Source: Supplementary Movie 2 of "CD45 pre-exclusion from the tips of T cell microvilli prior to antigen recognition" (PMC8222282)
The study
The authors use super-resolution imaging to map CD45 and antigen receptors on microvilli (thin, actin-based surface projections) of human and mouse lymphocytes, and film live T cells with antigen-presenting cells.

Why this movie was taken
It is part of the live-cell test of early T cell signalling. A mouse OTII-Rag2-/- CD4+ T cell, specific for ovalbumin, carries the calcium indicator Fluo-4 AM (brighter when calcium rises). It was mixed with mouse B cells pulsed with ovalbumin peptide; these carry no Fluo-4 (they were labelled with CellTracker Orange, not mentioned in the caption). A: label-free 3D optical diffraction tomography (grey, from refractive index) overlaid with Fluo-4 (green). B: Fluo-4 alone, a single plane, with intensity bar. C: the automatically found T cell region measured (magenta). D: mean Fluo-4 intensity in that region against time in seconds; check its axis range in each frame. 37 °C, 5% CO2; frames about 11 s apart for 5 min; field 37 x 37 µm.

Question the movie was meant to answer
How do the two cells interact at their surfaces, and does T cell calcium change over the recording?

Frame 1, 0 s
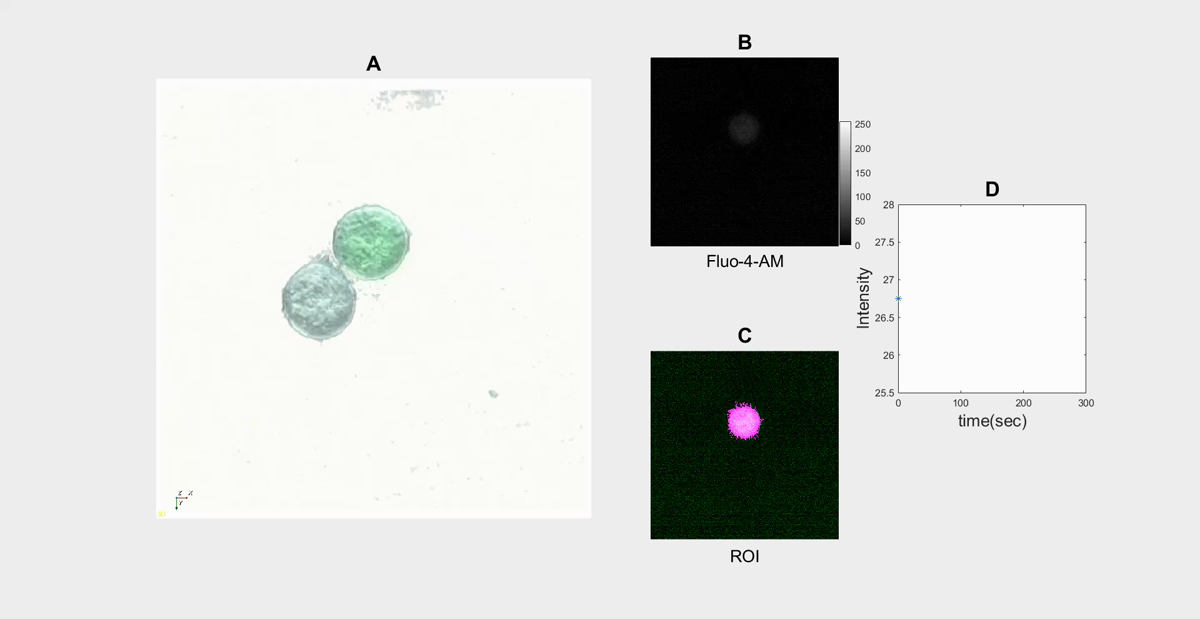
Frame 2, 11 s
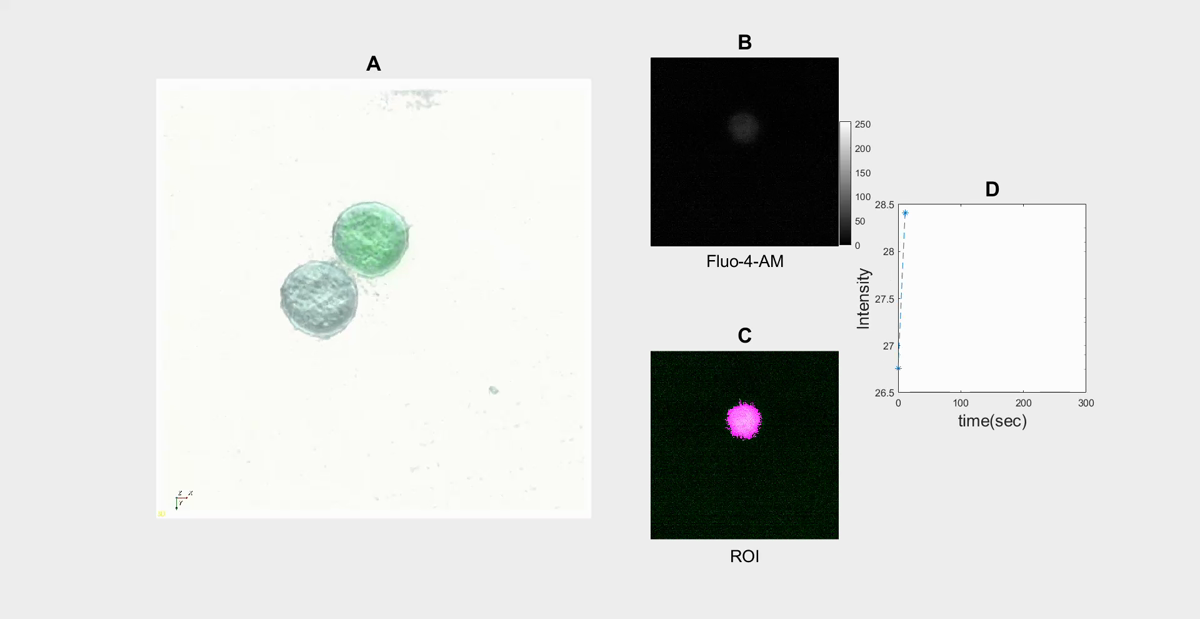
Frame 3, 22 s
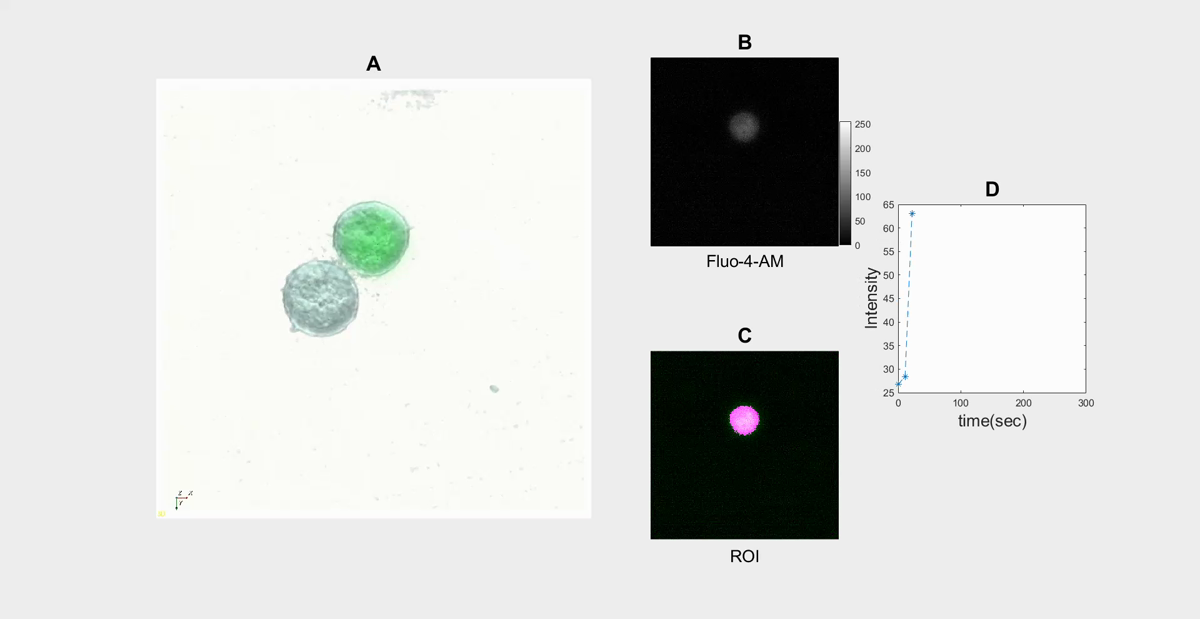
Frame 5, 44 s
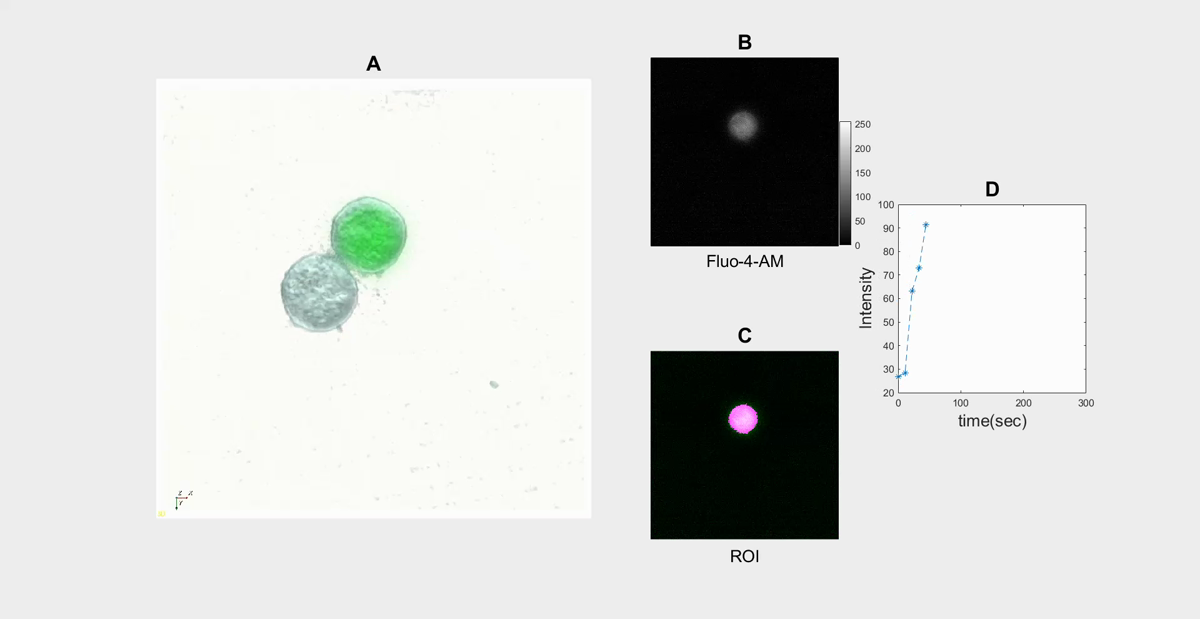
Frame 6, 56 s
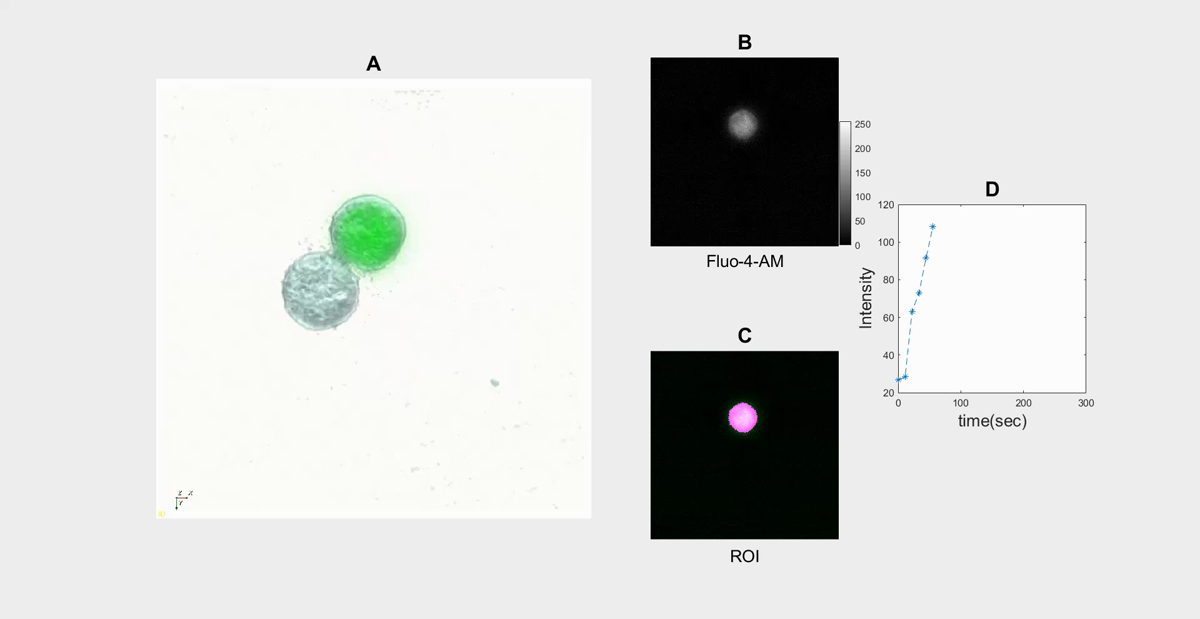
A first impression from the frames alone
T cell calcium rises from a near-tangent contact, and the junction tightens afterwards. Seen: at 0-22 s the cell bodies barely touch, with fine material beside the contact. Fluo-4 goes from about 28 to 63 between 11 and 22 s, while the visible gap closes only between 33 and 44 s. Known: receptor signalling can begin at microvillar tips, and signalling through the receptor can strengthen integrin adhesion. Inference: a very small contact may suffice to start the response, and the response may then pull the cells together. The cell was already touching its partner at low Fluo-4, so onset came at least about 11 s after the contact seen at 0 s. One pair cannot show cause, and a tilt of the pair or a slight widening of both cells' projected outlines could look like closing.

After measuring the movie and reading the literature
T cell calcium rises before its contact widens
In the one T cell–B cell pair that could be measured, T cell calcium begins to rise while the visible contact is narrow and the contact looks about twice as wide some 20 seconds later, an order of events the authors themselves already state; whether calcium causes the widening is untested.

A T cell meeting an antigen-bearing B cell was reported to raise its calcium from a near-point contact and tighten the junction afterwards. That order holds in 1 of 1 measurable pair. The tests that would show cause (full tomogram, many pairs, touching no-antigen pairs, calcium or integrin block) cannot be run on these files.

Calcium first. In a fixed disc that ignores the authors' automatic region, Fluo-4 reads 29, 34, 67, 79 and 99 in frames 1-5. The automatic region shrinks by a third at the same step, so the plotted jump is slightly inflated, but total signal doubles too. No contact-side bias is seen.

Then the junction. The fitted body gap falls from +0.18 µm at 0 s to zero at 33 s and -0.23 µm at 44 s. The bridge is 1.1-1.4 µm through 33 s and 2.7 µm at 44 s. All cut-offs agree in direction, but looser ones put the early bridge at 1.6-3.3 µm and reduce the step to about 1.4-1.5-fold. So the bridge steps up about two frames after calcium starts, while its absolute early width is uncertain.

Against 'tightens afterwards': the bodies approach before the calcium jump, part to about zero gap at 100-156 s while calcium is high, and the bridge narrows partly then. Outline growth cannot explain the early step. Tilt, or a broad contact out of view, remains possible.

The other movies add 0 of 2. In movie 3 one cell rises with no body contact I can see, and another near a B cell loses signal. In the unpulsed movie the nearest pair stays apart by a thin strip or a narrow late bridge, so it is no touching control.

The source paper holds the main point. It says microvillus contacts induce calcium influx before a mature, flattened synapse, and tells a reviewer that flux precedes a stable synapse in 7 of 10 cells. The reviewer called that order known since the 1990s. Supplementary Fig. 12d appears to plot this cell, with contact marked at about 10-15 s, which undercuts the proposed 11 s wait after contact. Junction width is not plotted.

Related work shows a push, calcium, pull sequence on beads and synapse area growing with a half-time near 40 s under similar tomography, so widening tens of seconds after contact is expected.

What remains is the idea that calcium draws the cells together. It is untested, and the early approach and later parting count against a simple version. The finding is real in this pair, ordinary, and largely the authors' own conclusion.

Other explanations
1. The cells were still settling together when filming began, with calcium rising in parallel, so the order reflects thresholds of each readout. For: gap falls at a near-even pace from frame 1; the step shrinks with a loose cut-off. Against: bridge width does not grow in frames 1-3 at any cut-off, then steps up at frame 5. About 40% as a contributor; compatible with the best explanation.
2. Tilt of the pair. For: centre distance first drops 6.63 to 6.24 µm, then returns to 6.7-6.8 µm; the bridge also narrows partly in frames 11-15. Against: the bridge stays wider than at the start once distance is restored (2.0-3.2 v 1.1-1.4 µm). About 25%.
3. Broad contact hidden above or below the visible outline before 22 s. Cannot be excluded; light shows between outlines in frames 1-4, but loose cut-offs bridge 1.6-3.3 µm there. About 25%.
4. Fluo-4 jump from region change or focus. Fixed disc still doubles. Below 5% for the rise; later single-frame swings may include focus.
5. Outlines widening. Radii nearly flat in frames 2-5. About 5% for that step.
Rivals can act together, so these do not sum to 100%.

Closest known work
Nearest: PMC8222282 (source, opened): same cell, same calcium trace and same stated order (7 of 10 cells); what is left is only the junction-width measurement in one pair.
PMC3091878 (opened): T cell against anti-CD3 bead; latency 45 s, push, calcium at about 88 s, pull at about 182 s. Same: mechanical engagement before calcium, pulling after; push and calcium weakly correlated. Differs: bead, slower.
PMC7817186 (opened): same tomography method, CAR-T on target, synapse area grows with half-time about 40 s. Same: widening over tens of seconds. Differs: CAR, no calcium in the passages returned.
PMC4956410 (opened): calcium entry organises synaptic actin; cites earlier links of calcium to spreading and synapse stabilisation. Differs: spread cells on coverslips.
PMC5964120 (opened): signalling clusters form without calcium influx; bears on causation only.
PMC10036606 (abstract only): microvillar contacts under 0.5 µm support antigen-dependent signalling.
PMC12265740 (opened, abstract only available): protrusions start CAR signalling from first contact to synapse.
Bunnell 2002 and Campi 2005 known only through the reviewer's remark.

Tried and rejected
First Fluo-4 measurement used wrong panel offsets and is discarded for fluorescence and region; a check failed on array size; a check replaces both. Cut-off 205 for circles fell inside the outline and gave no usable gap. Circle fits to movie 3 cell 2 were wrong because of halo and a clipped partner (seen in overlay); visual reading only. A region artefact behind the calcium jump was tested and rejected. A calcium front from the contact side was looked for and not found at 11 s sampling; the method was not shown to detect such a front, so this is weak. Literature searches returned no paper plotting calcium against contact width in T-B pairs, but cover only open papers by title and abstract.

